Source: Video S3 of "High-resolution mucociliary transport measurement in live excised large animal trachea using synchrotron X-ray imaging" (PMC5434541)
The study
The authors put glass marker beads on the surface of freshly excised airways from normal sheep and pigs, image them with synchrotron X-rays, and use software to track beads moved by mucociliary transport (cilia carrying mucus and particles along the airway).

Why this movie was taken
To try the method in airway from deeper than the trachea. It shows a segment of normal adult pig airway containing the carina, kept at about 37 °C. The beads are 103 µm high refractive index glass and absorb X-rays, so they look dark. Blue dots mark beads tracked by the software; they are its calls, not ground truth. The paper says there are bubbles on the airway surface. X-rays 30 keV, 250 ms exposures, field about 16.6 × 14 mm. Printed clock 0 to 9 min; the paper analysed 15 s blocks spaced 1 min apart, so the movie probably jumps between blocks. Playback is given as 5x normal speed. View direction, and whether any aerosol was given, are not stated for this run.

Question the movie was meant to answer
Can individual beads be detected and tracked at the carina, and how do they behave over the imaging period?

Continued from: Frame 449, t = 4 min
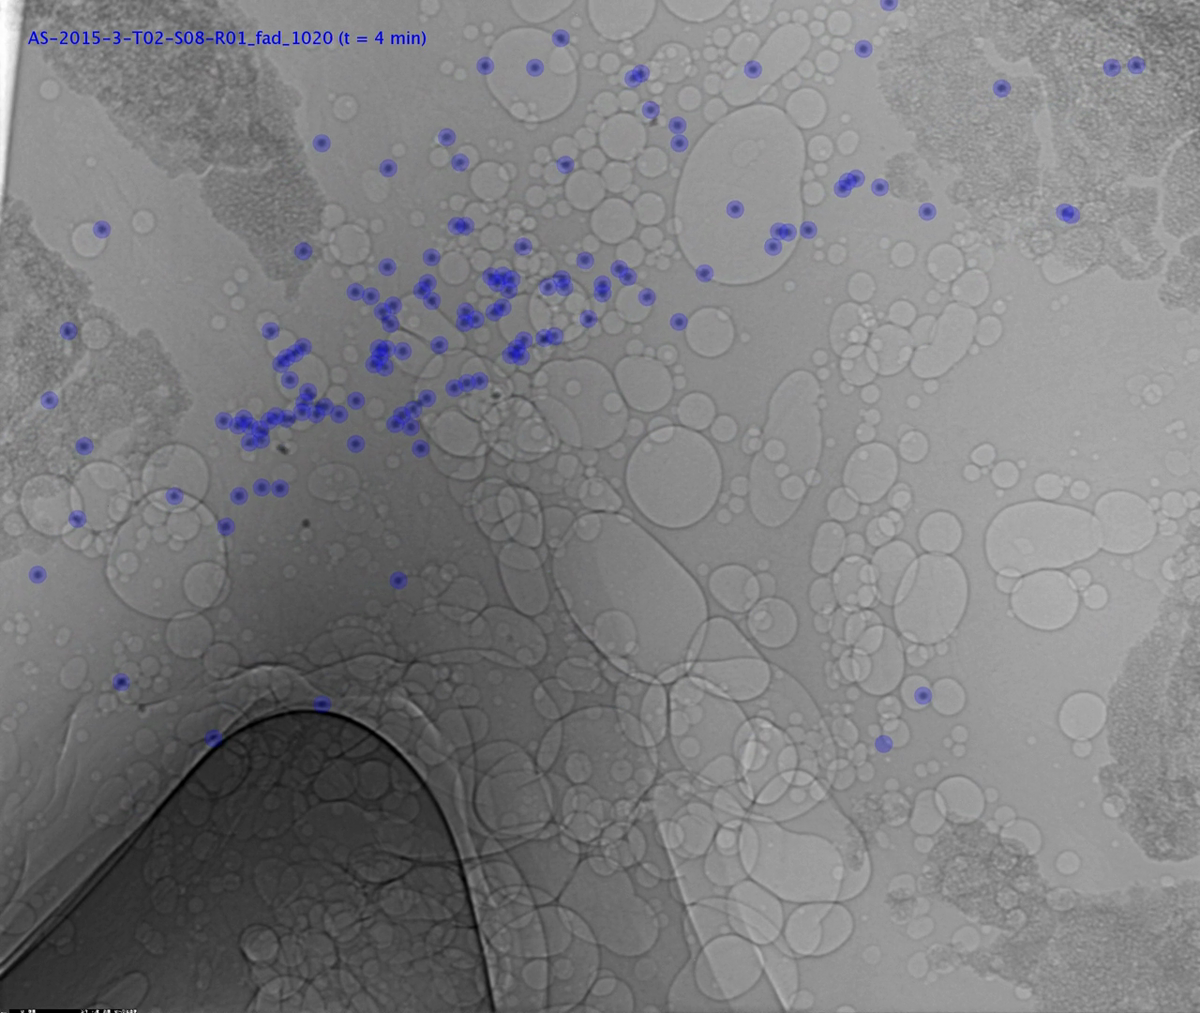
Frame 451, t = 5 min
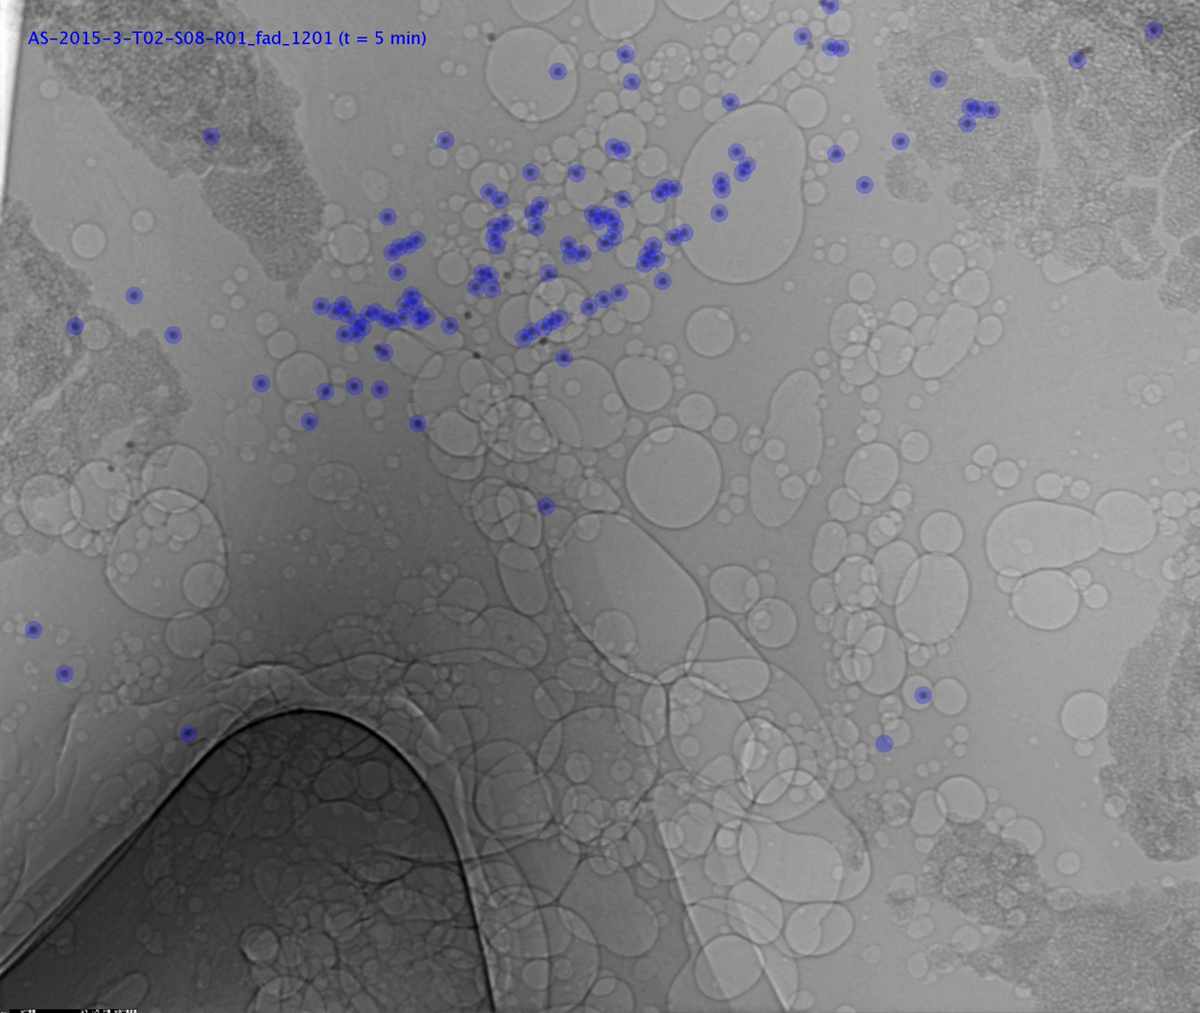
The mucociliary layer is still carrying beads past the carina, but its acceleration now looks uneven. Over the unseen 45 s, crowded-flank beads advance about 1.9 to 2.2 mm (2.5 to 2.9 mm/min, up from 2 to 2.5 in the last gap). Beads just beyond the ridge mostly cover 1.7 to 2.3 mm (2.2 to 3 mm/min), no faster than before. A far group that keeps its shape moves about 3.2 mm (4.2 mm/min), so transport there has probably levelled off.

Neighbouring clumps beyond the ridge differ: one nearer it makes about 3 mm/min, one farther out 2.2. The mucus thus shears between cohesive clumps, perhaps through uneven ciliary drive, thickness or liquid flow.

The low flank is nearly empty, and most beads match earlier ones, so upstream supply has dwindled. At the ridge margin the two stray beads probably moved 1.2 to 1.4 mm away from the main stream. The small bead against the ridge edge and the apex bead, now hard to see on the dark ridge line, each slipped about 0.3 to 0.35 mm the same way. Four beads sharing this course suggest a separate local flow or an opposing surface.

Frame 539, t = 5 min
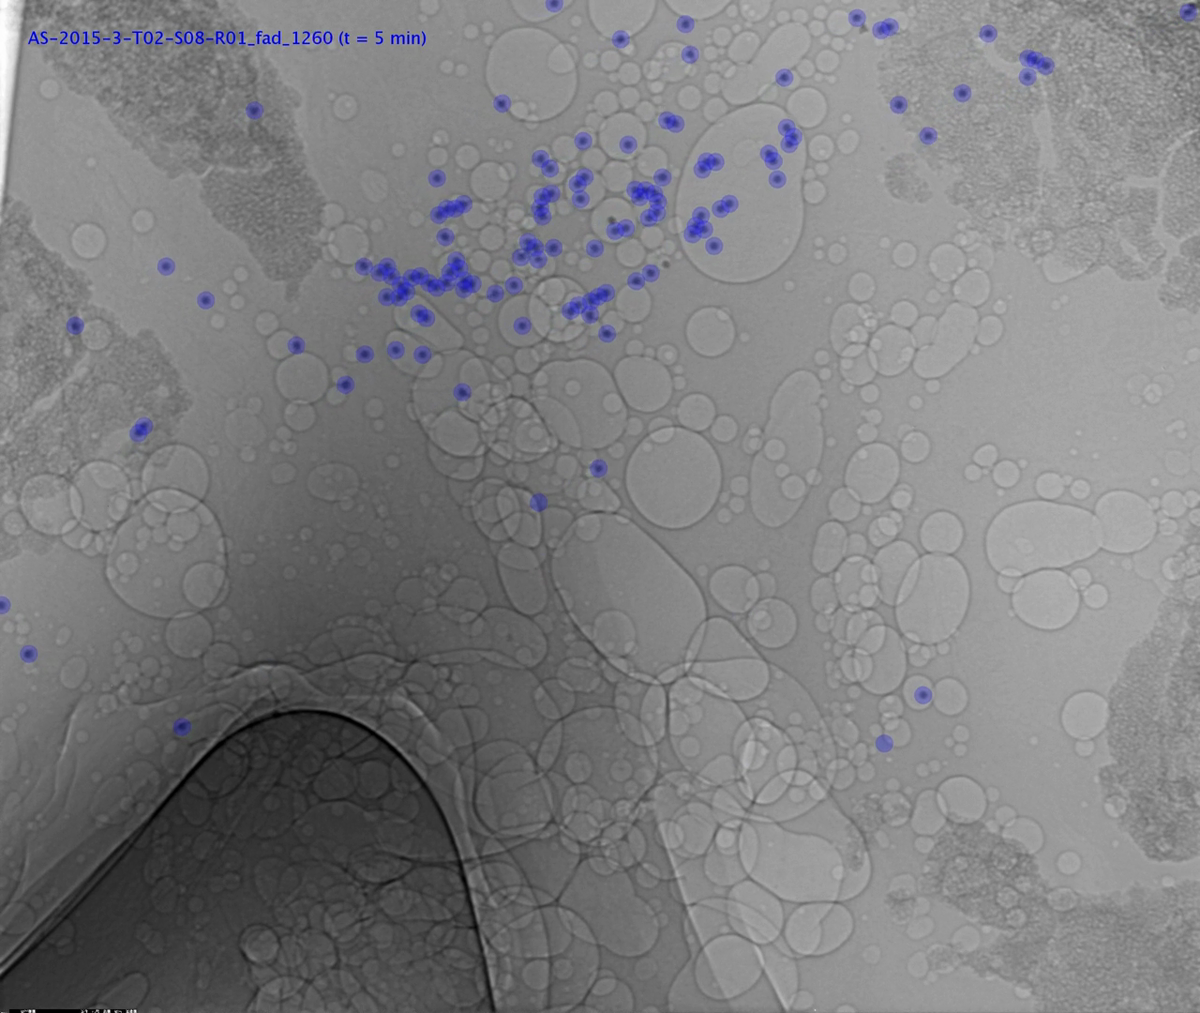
The mucociliary layer keeps its fast pace through this whole block of about 15 s, and the crowded stream now moves more evenly. Flank beads advance about 0.7 to 0.8 mm (2.9 to 3.2 mm/min, above the 2 to 2.7 of the last block), while beads just beyond the ridge still make about 2.7 to 3.8. A far group covers 1.1 mm (4.5 mm/min) with its arrangement intact, and one farther clump probably reaches 6 to 7 mm/min. Stronger ciliary drive, better-hydrated mucus or draining liquid remain possible causes.

Separate motion at the ridge margin has strengthened: the two stray beads move steadily away from the main stream at about 2.4 mm/min, and the leading one leaves the field. The apex bead, until now nearly still within blocks, slides about 0.35 mm the same way (1.5 mm/min) without a mark, and the bead against the ridge edge creeps about 0.13 mm. Both are weakly driven rather than anchored.

Beyond the far flank, a trailing bead catches a slower one until they touch, so transport is locally uneven there. Upstream supply stays sparse, and brief marks on bubble edges are probably false.

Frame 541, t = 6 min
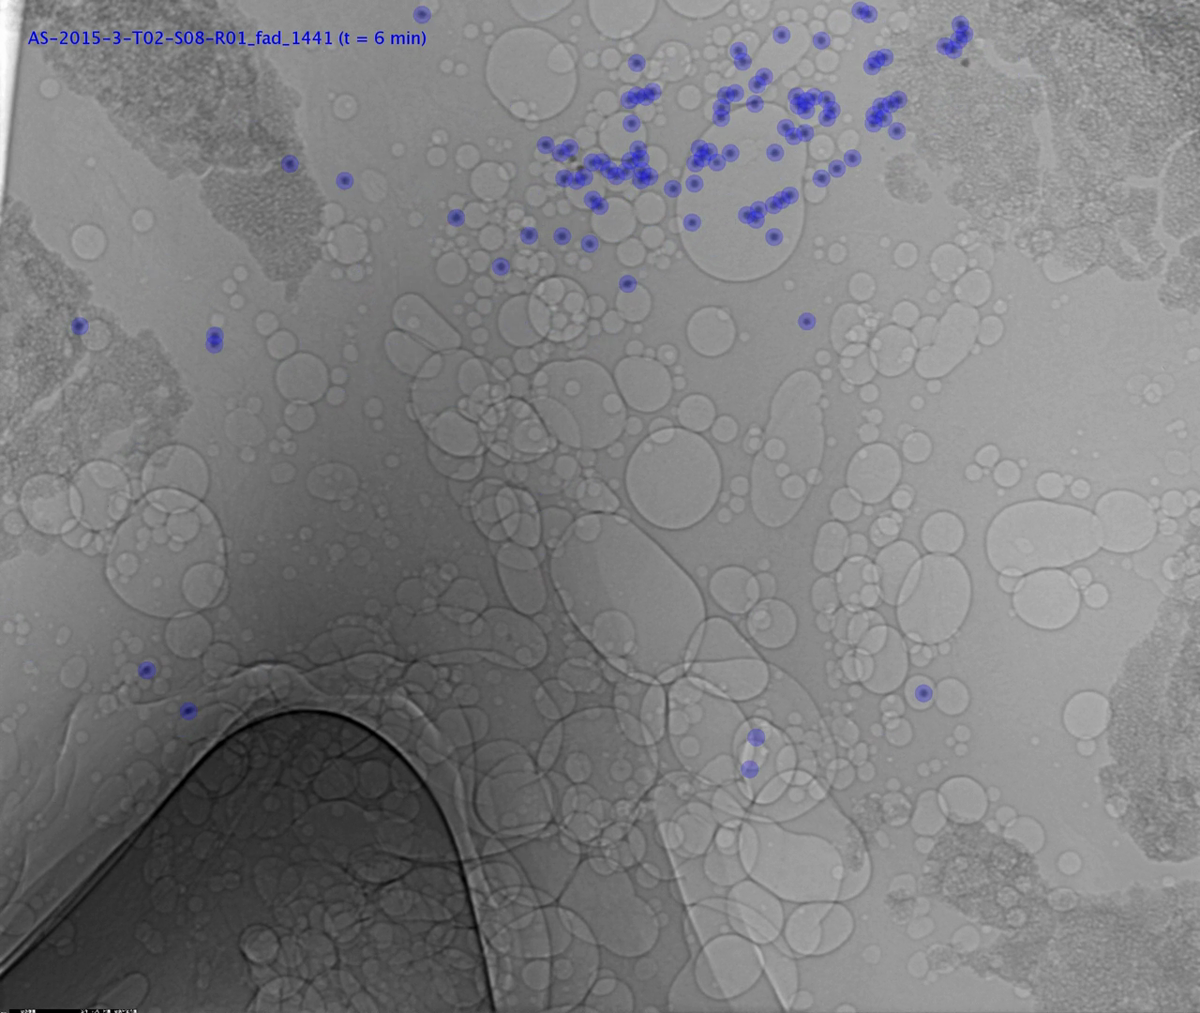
The mucociliary layer has sped up again and now moves almost as one sheet. Over the unseen 45 s, the crowded trailing clumps advance about 2.7 to 3.1 mm (3.6 to 4.1 mm/min, against 2.5 to 2.9 in the last gap), while groups ahead cover about 2.6 to 2.9 mm (3.5 to 3.9). Clumps and rows keep their arrangement, so the mucus stays cohesive, and the speed gradient along the path has largely flattened. Most of this ground was crossed at only about 3 mm/min in the last block, so reaching a faster region does not explain the gain. Ciliary drive or hydration may have risen; draining liquid is not excluded.

Toward the outer edge, a pair makes only about 2 mm/min and another bead barely moves, so drive or anchoring there remains patchy. Few beads follow behind, so clearance is emptying the flank.

Both stray beads are gone from the ridge margin, and two others now lie along their route. These are probably the former apex and ridge-edge beads, 1.2 and 0.9 mm farther on, which fits their speeds and headings better than a nearly still apex bead. The fixed bead opposite stays put. Two new marks on bubble edges lack clear beads.

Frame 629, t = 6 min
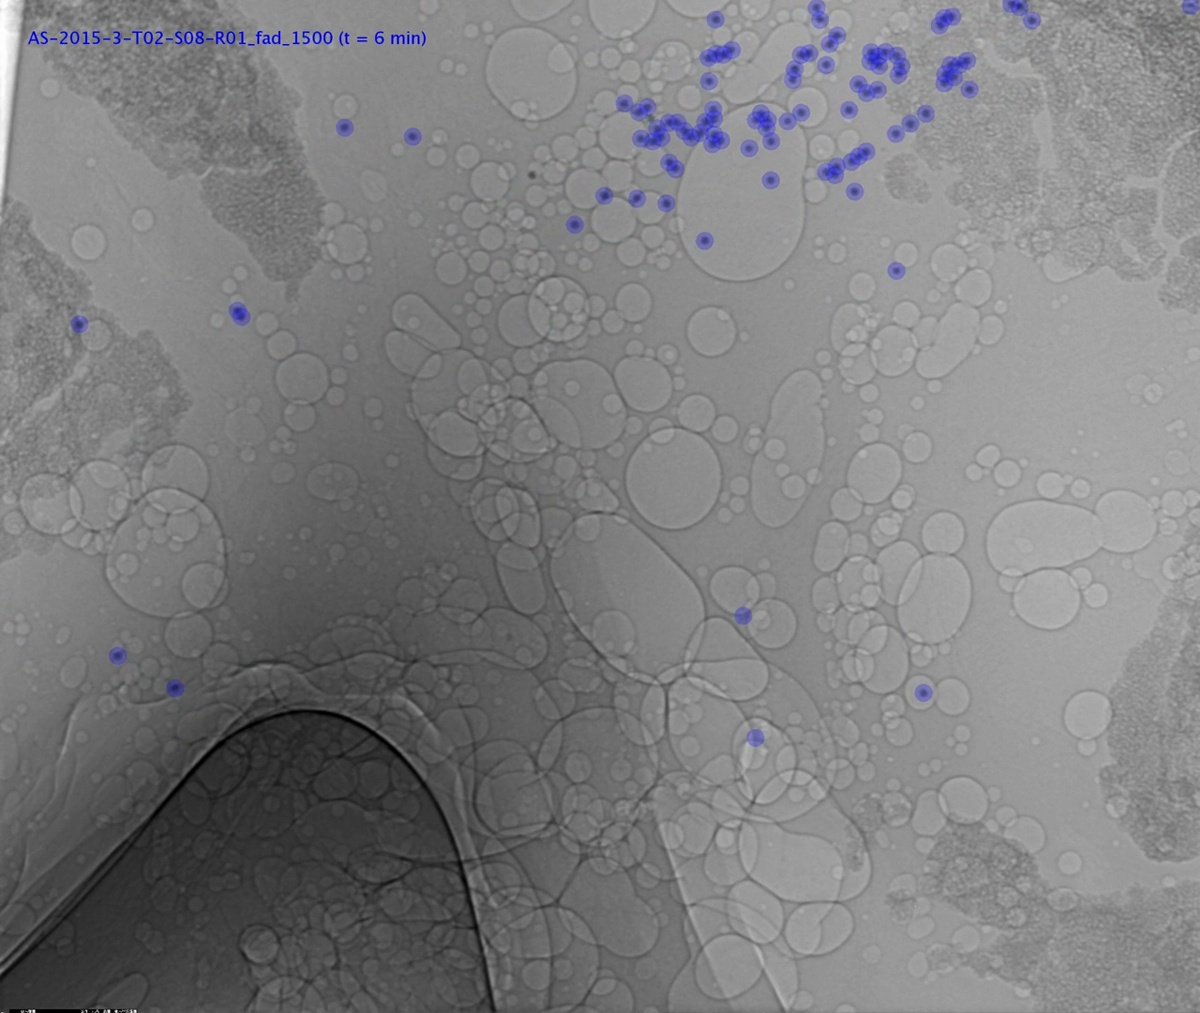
The mucociliary layer runs faster still through this roughly 15 s block, and most of the crowd now travels as one sheet. Beads and clumps across it advance about 1.15 to 1.3 mm (4.6 to 5.2 mm/min, up from 3.5 to 4.1 over the last gap), steadily and with rows intact, so the mucus is barely stretching.

Shear is now mainly across the stream: the lone bead on the ridge-facing side makes about 5.8 mm/min, outlying beads on the other side 4.5 and 3.7, the outer pair 2, and the outermost bead almost nothing. Drive may fall, or anchoring increase, toward that edge; a channel of draining liquid could look similar.

At the ridge margin, the two following beads drift away from the main stream at about 1.5 to 1.8 mm/min. Each quickens slightly as it goes, as the strays before them did along the same route, so that separate flow continues.

Several leading beads leave the field without clear replacement upstream, so the view is emptying. One unmarked trailing bead still moves with the crowd. The fixed bead opposite stays put; marks flickering among bubbles are probably false.

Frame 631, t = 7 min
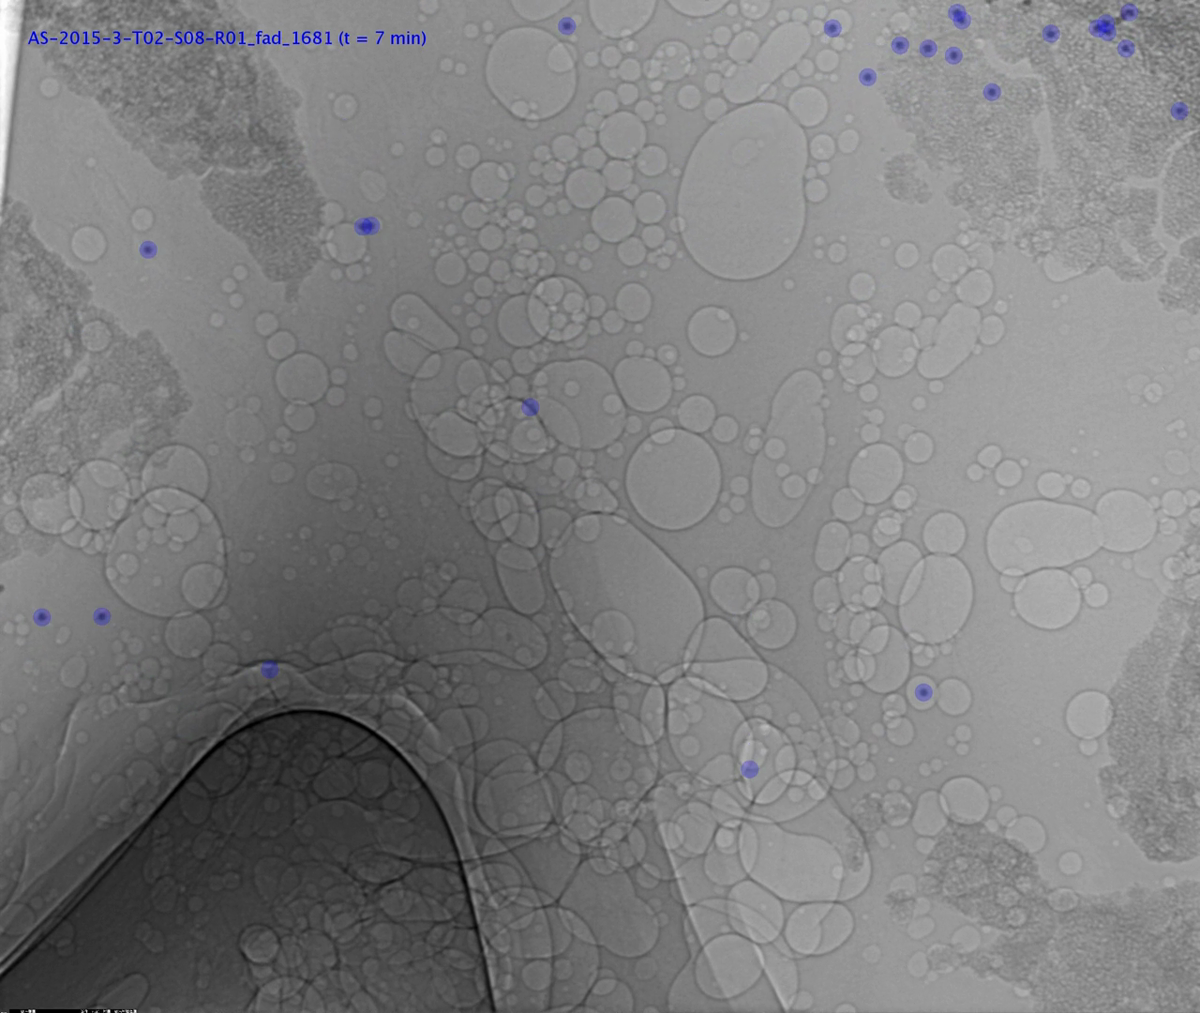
The mucociliary layer has speeded up again and swept nearly all of the crowd out of view, so the emptying reflects clearance with little new supply, not failing transport. Over the unseen 45 s or so, the trailing row, including the unmarked bead (now marked), keeps its arrangement while advancing about 4.5 mm (6 mm/min, against 4.6 to 5.2 in the last block). Clumps ahead make about 5.6, so the mucus still behaves as a nearly rigid sheet. Faster beating or better hydration remains possible, as does draining liquid, though the bubbles have not moved.

The outer edge has picked up too: one outlier makes about 4.5 mm/min, the pair about 2.9, and the outermost bead about 1.9. That last bead was therefore weakly driven or briefly held, not firmly anchored, but the cross-stream gradient persists.

At the ridge margin, two beads probably continued 1.2 to 1.4 mm away from the main stream. The fixed bead opposite stays stuck despite the faster flow, and new marks on the ridge and bubble edges lack clear beads.

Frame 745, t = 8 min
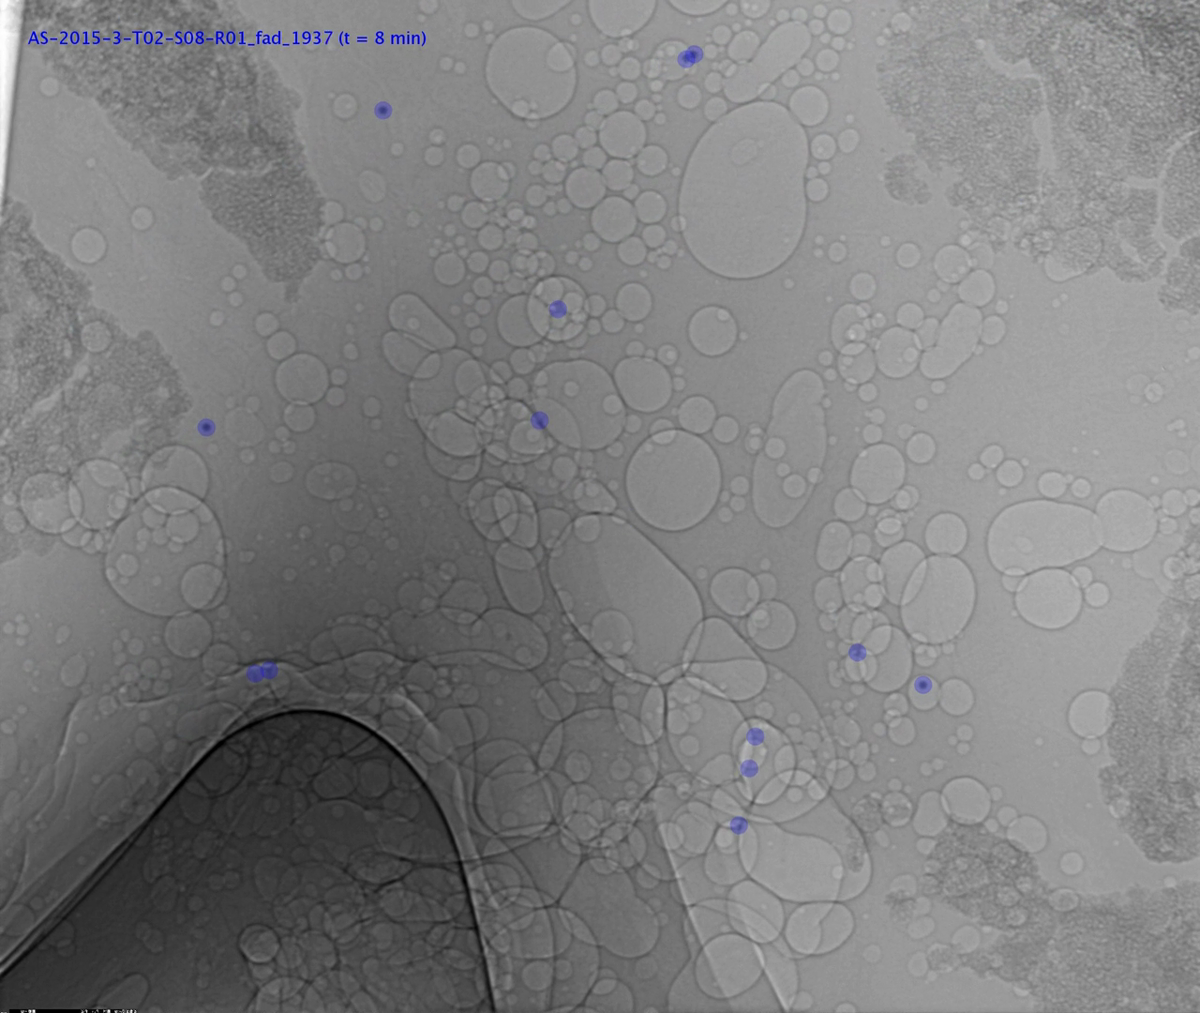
The mucociliary layer has finished sweeping the crowd from view and is still gaining speed at its slow outer edge. During the 7 min block the last row advances about 1.5 to 1.6 mm (6 to 6.6 mm/min) and keeps its arrangement. At that pace it should leave during the unseen 45 s, so the emptiness reflects clearance with almost no new supply.

The outer pair quickens from about 4 mm/min to nearly 5 across the gap and 6 after it, and the outermost bead from about 3.2 to 3.6 and then 5. Stronger ciliary drive or better-hydrated mucus remains possible, as does draining liquid.

The two beads left over from the ridge margin converge until almost touching. One still heads away from the main stream at about 2.6 mm/min, while the other already climbs roughly parallel to that stream at 2.8. By 8 min one dark bead, probably the one that had turned, lies about 2.5 mm farther up and moves with the stream. That favours a curved local path rejoining it over an opposing surface.

The "fixed" bead opposite slips about 0.1 mm, so it is tightly held but not immovable. Remaining marks on bubble edges are probably false.

